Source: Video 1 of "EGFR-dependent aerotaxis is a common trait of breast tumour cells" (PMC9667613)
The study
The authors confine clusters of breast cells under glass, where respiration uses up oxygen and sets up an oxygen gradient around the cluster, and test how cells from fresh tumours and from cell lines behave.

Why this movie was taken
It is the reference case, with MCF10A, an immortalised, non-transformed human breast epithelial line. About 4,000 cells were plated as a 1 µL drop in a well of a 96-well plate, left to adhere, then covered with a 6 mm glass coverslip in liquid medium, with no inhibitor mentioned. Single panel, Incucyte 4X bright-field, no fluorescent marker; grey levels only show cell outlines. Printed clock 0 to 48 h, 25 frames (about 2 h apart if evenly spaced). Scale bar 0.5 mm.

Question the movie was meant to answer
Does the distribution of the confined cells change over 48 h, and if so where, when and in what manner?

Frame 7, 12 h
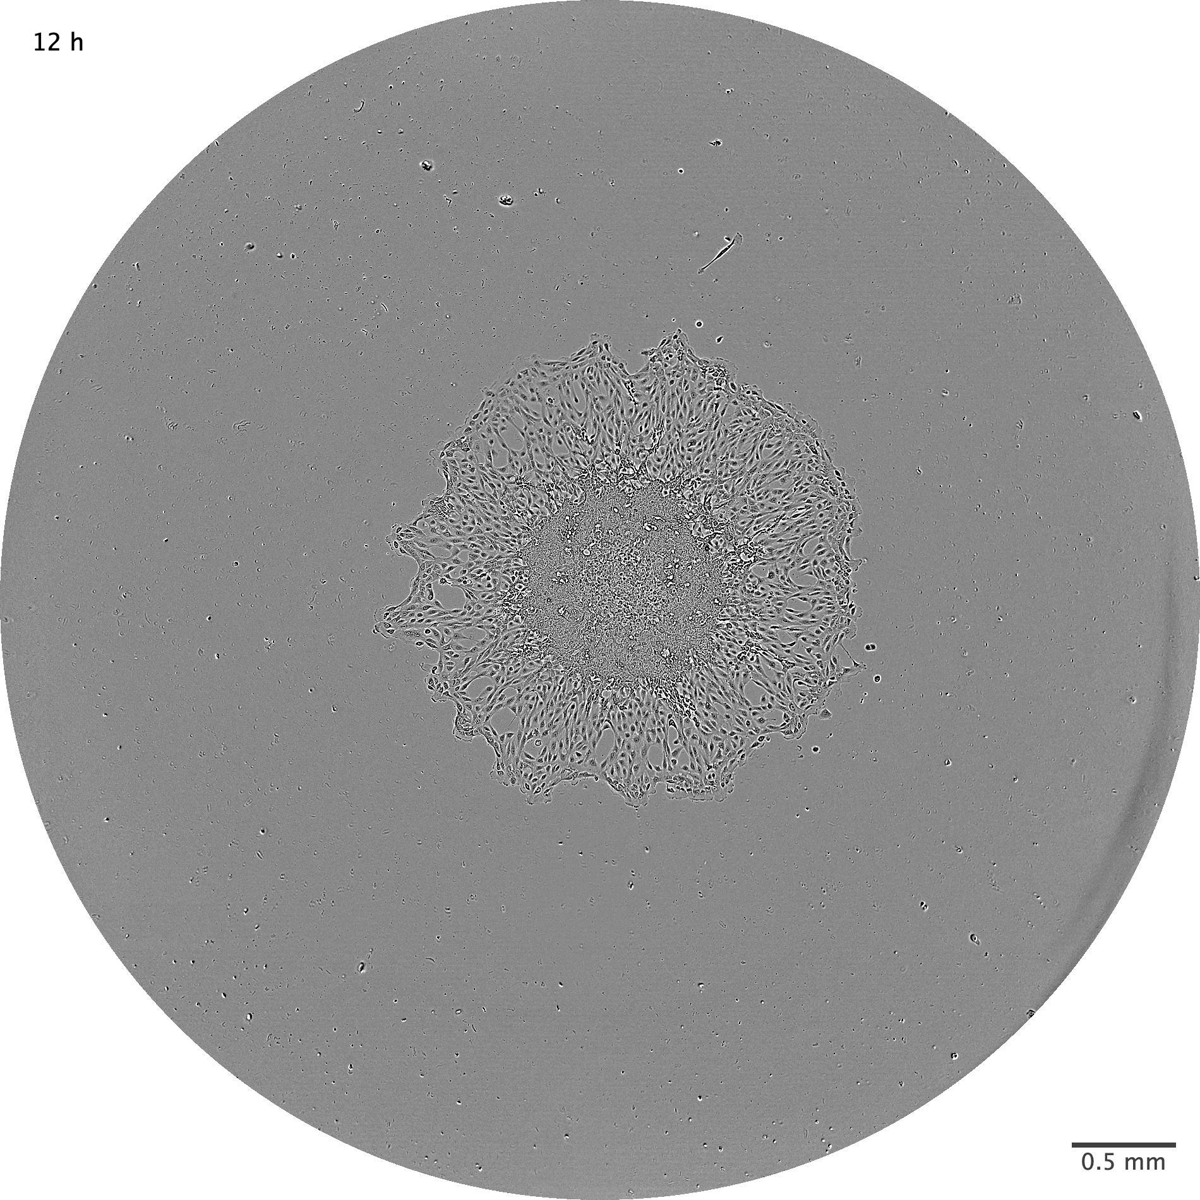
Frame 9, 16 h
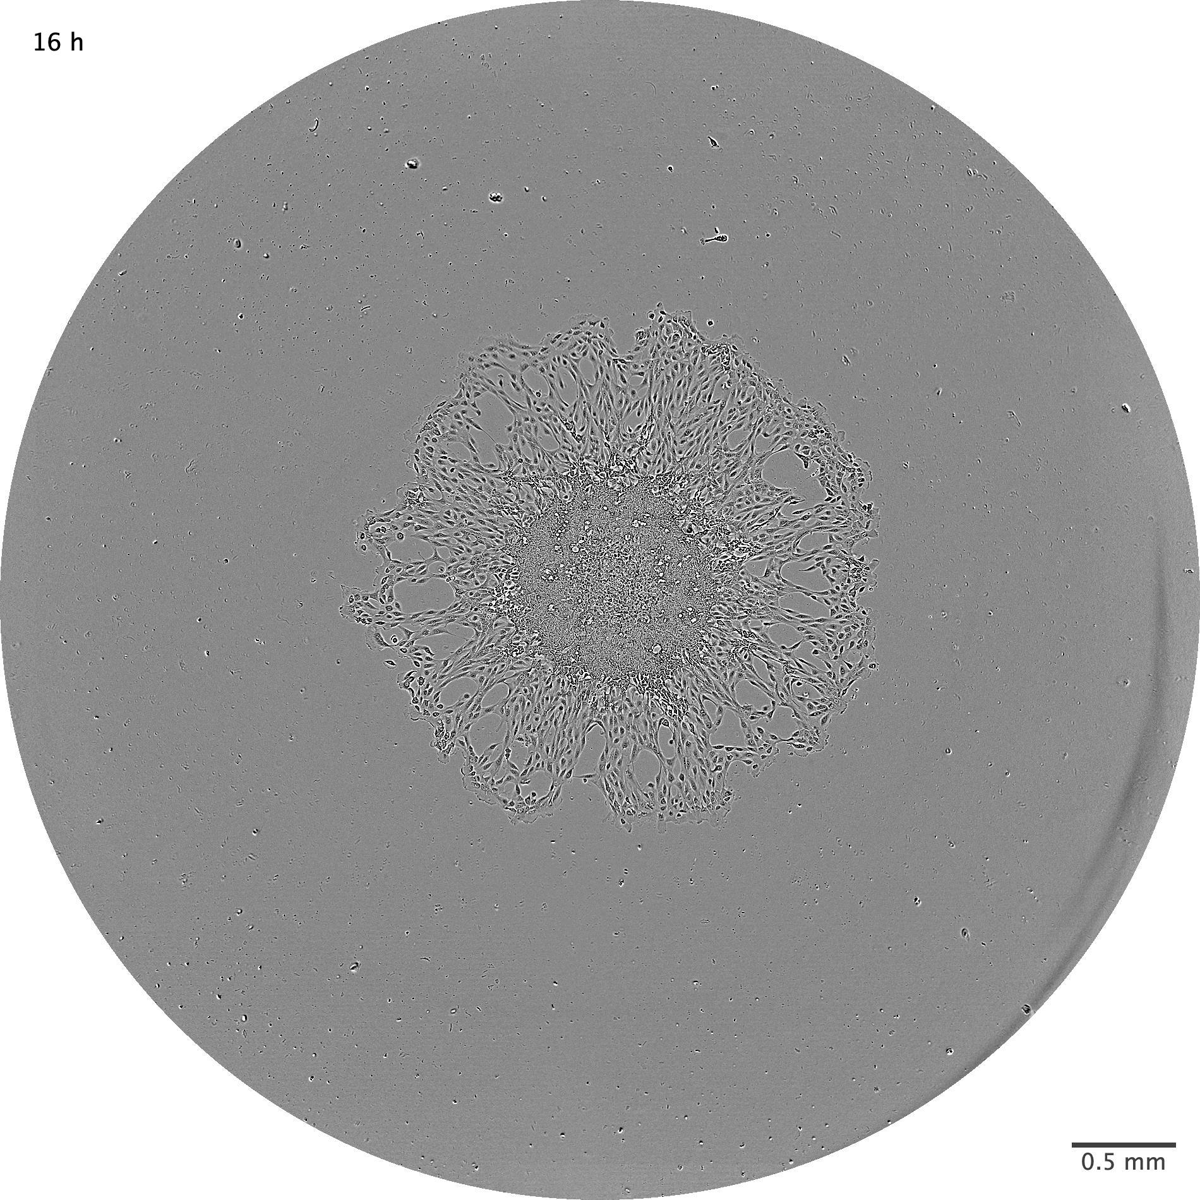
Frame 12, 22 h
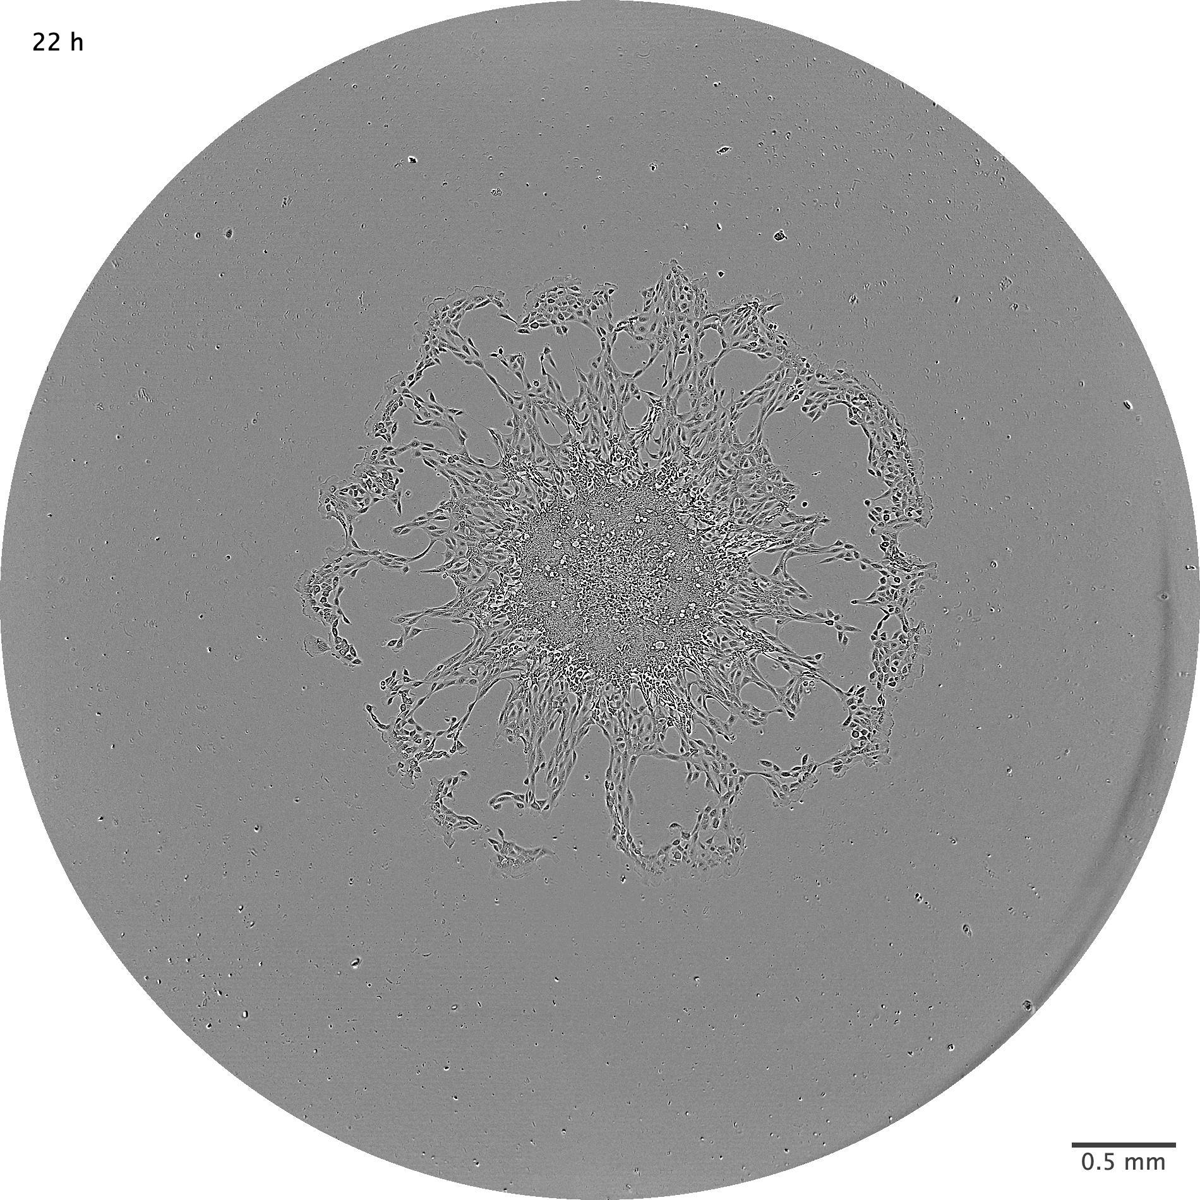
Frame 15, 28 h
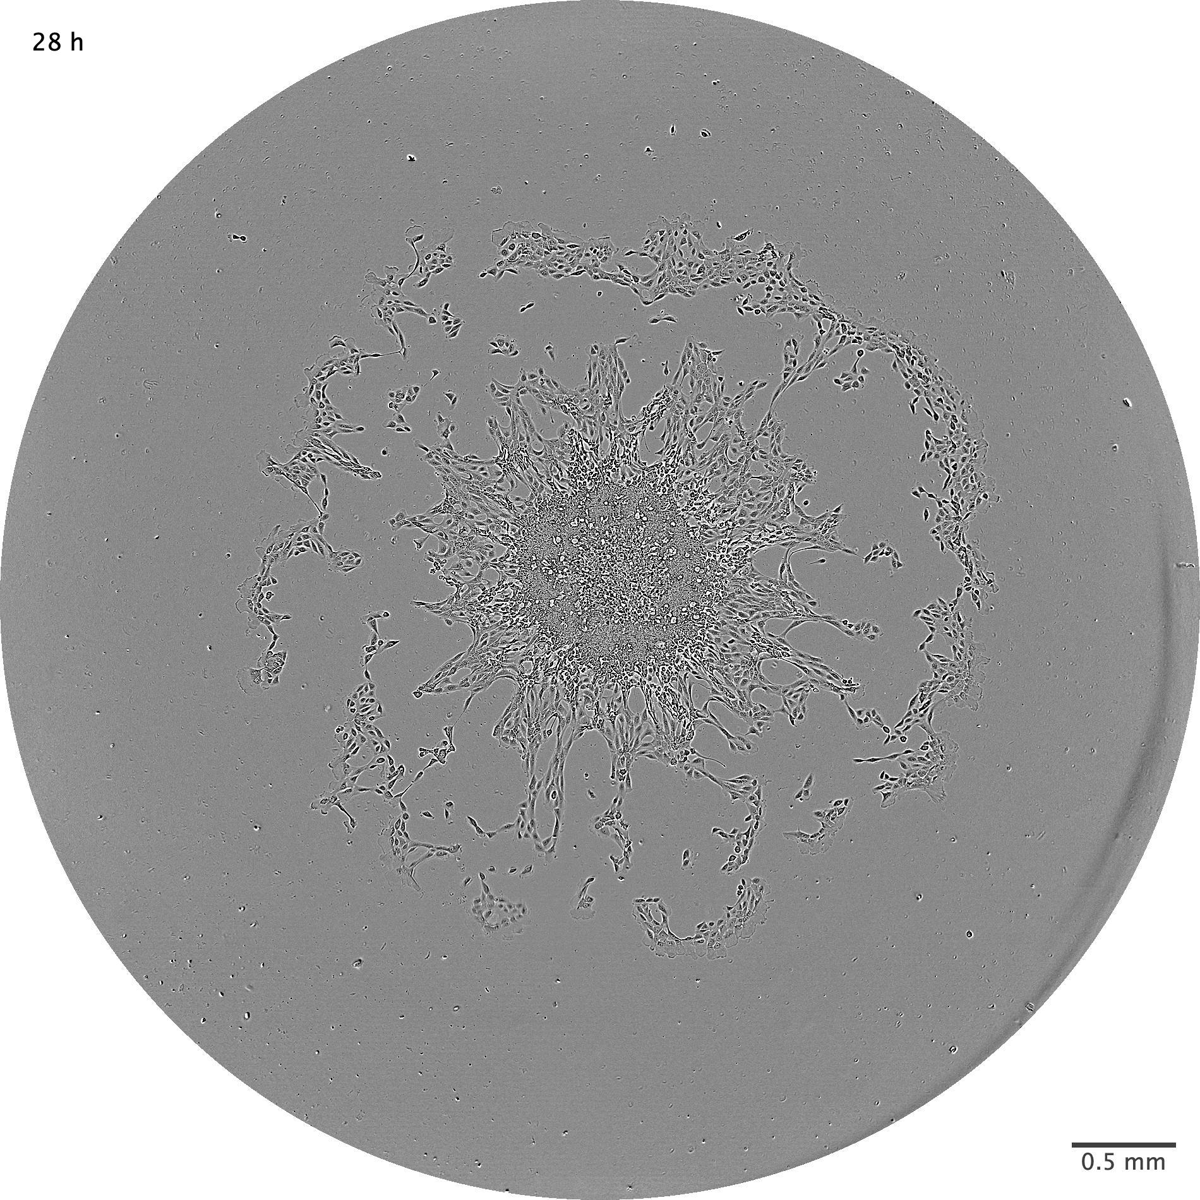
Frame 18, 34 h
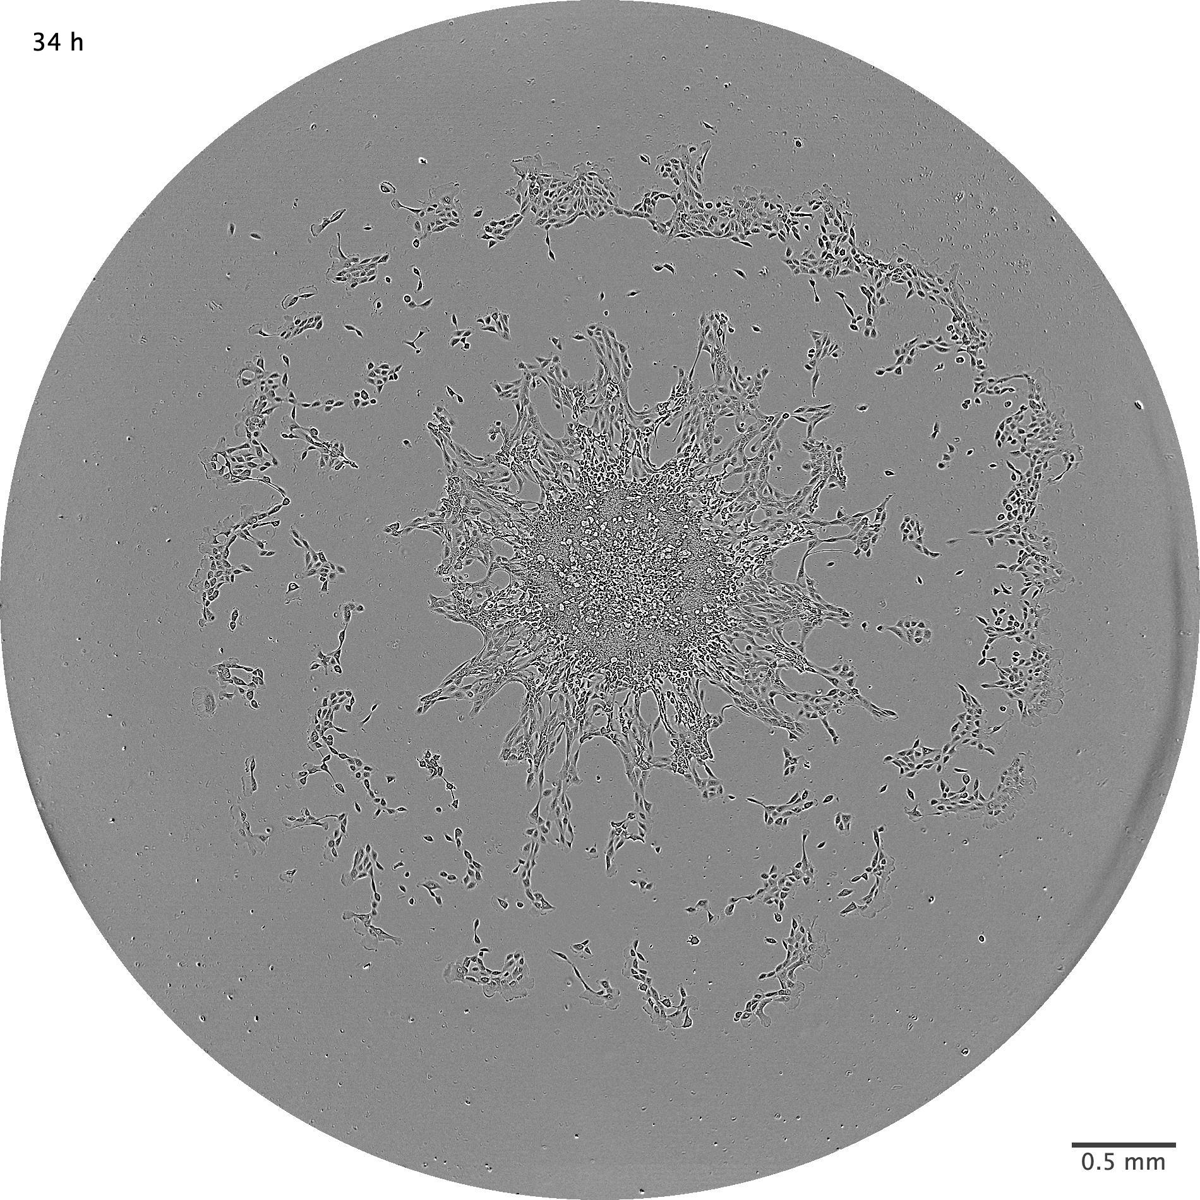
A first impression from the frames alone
Core texture converts from the centre outward, which could be decompaction rather than damage. Frames: the fine-grained core first shows resolvable small dark-edged cells in its middle at about 10-12 h. This coarse zone enlarges behind an uneven boundary, leaving fine-grained patches near the core's edge at 28-42 h, and fills almost all of it by 48 h. The core boundary hardly moves. The conversion therefore spreads over roughly half a millimetre in about 36 h, of the order of 10 µm per hour, far slower than the front. The notes favour stress, rounding or death. An opposite reading fits as well: a thick, overpacked layer gives little contrast at 0 h, and cells become visible as the mass thins or rounds loose. The early onset in the middle, not at the edge where cells leave, fits position-dependent hypoxia better than simple thinning, but focus sharpens at about 10 h and complicates the start. A slow outward wave of cell-state change inside a stationary disc is not explained by the background.

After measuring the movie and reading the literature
Crowded centre roughens early, without a travelling wave
In one movie of a covered patch of breast cells, the crowded middle changes from smooth to cobbled, starting at its centre within about 6-10 hours, but afterwards all parts of it roughen together, so a slow outward wave is not supported and the cause is untested.

When a small crowded patch of MCF10A cells is covered with glass, the rim crawls out and a dense disc stays behind. The first reader saw this disc turn from smooth to cobbled, from the middle outward at about 10 µm/h.

The main test of that wave came out against it. From frame 6 onward, texture reaches its half-rise at frame 13-14 in 7 of 7 radial bins, with similar increments; one spatial pattern holds 99.5% of the variance. The same measure spreads a simulated 10 µm/h front over 13 frames and follows the real migration front. A fixed threshold still gives a growing disc, as would any centre-peaked profile that brightens everywhere.

The change itself is seen: local contrast at the centre rises from 33 to 74. An early head start at the centre is also seen, though only in the right half of this one well: half of the rise is reached at frame 6-7 near the centre and at frame 10-12 farther out. Focus is a reduced but not removed concern, since the right core also steps up at frame 5-6.

The cause is untested. I favour rounding, bulging or shedding of over-packed cells in place (about 45%, inference). Decompaction has weak support: the texture period at the centre rises only from about 13-14 to 16 µm, while that of a ring patch falls. Cells at the centre keep their positions between frames, less so farther out. Oxygen is a poor spatial cue, because in the paper's T6 map the cluster is near anoxic within ten minutes. Living, dying and heaped cells look alike here.

Image stitching remains a caution: a low-noise strip crosses the well and the early coarse patch is squarish. The pattern follows the tissue through 4 of 4 frame jumps, which excludes a screen-fixed display artefact but not a stage-fixed seam.

The change repeats in 0 of 4 other movies, but none is MCF10A in liquid medium. Confined MCF10A in Cultrex becomes smoother instead, so confinement alone is not enough.

In the paper, Fig. 6A,B (MCF10A without matrix) shows a pale centre at 0 h, filled at 30 h, plotted as cell distribution; Fig. 1B shows almost no such rise. Because the plotted density is image signal, texture might be read as cell number near the centre; I did not rerun their processing to test this. Figs 2, 4, 5, 7, 8 and supplementary images were not opened. Death or extrusion under coverslip hypoxia, crowding or starvation is known in kind. What remains new is a head start in one well.

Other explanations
1. Decompaction or thinning (about 20%). FOR: cells leave outward, cells become resolvable, and the texture period at the centre rises from about 13-14 to 16 µm. AGAINST: a small rise; in a patch of the residual annulus the period falls from about 19-21 to 16 µm; onset is central, not at the emptying edge.
2. Compaction, retraction or heaping (about 15%). FOR: the annulus period falls; high contrast can mean height. AGAINST: the centre period rises slightly; the boundary looks steady; height was not measured.
3. Imaging artefact as the main cause: focus, stitching, contrast clipping (about 15%; more as a contributor). FOR: left/right focus split at f1-5 with a change at f6; vertical low-noise strip at x about 540-640, suggesting stitched tiles; squarish patch; one shared mode over the core is what a global contrast or focus change could give. AGAINST: the right core rises before and across f6 while its annulus does not; growth continues over 30 h; the texture map follows tissue through 4 of 4 frame jumps (0.93-0.96 tracked, 0.55-0.75 static; printed as 'opp' through a sign slip). This excludes a screen-fixed pattern, not a stage-fixed seam. The patch (x 585-660, y 530-625) overlaps the strip only in part.
4. Outward travelling wave of cell-state change (about 5%). FOR: early right-half lag. AGAINST: a check.

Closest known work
Nearest: PMC9667613 (source, opened). Fig. 6B plots a similar centre rise in MCF10A under glass. Left as new: only the centre-first onset and its lag, in one well.
PMC6208388 (opened by keyword): same assay and cells; O2 <1% at the cluster centre, 10 to 1% within <100 µm at the edge, EGFR activity differing between centre and border. No core morphology over time in the passages read.
PMC3918843 (opened by keyword): coverslip hypoxia kills heart cells over 15-180 min in glucose-free medium, with hypoxic and transition regions. Different cells; no centre-first imaging in the passages read.
PMC12571905 (abstract opening only): crowded cells with least energy are selected for extrusion; possible mechanism, no covered disc.
PMC13621968 (abstract opening only): glucose or glutamine starvation triggers a wave of extrusion; different setting.

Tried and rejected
First radial profiles used an unregistered, slightly misplaced centre; redone in a check. Automatic outlining of the core failed, so its radius and steadiness are visual. The bright-body count returned almost only zeros because the threshold was too high; no count is claimed. Seam detection was inconclusive. The first texture-shift test printed nothing; redone in a check, with the label sign reversed. A stage-fixed seam, focus held constant over the whole core, height, viability and replication could not be tested.

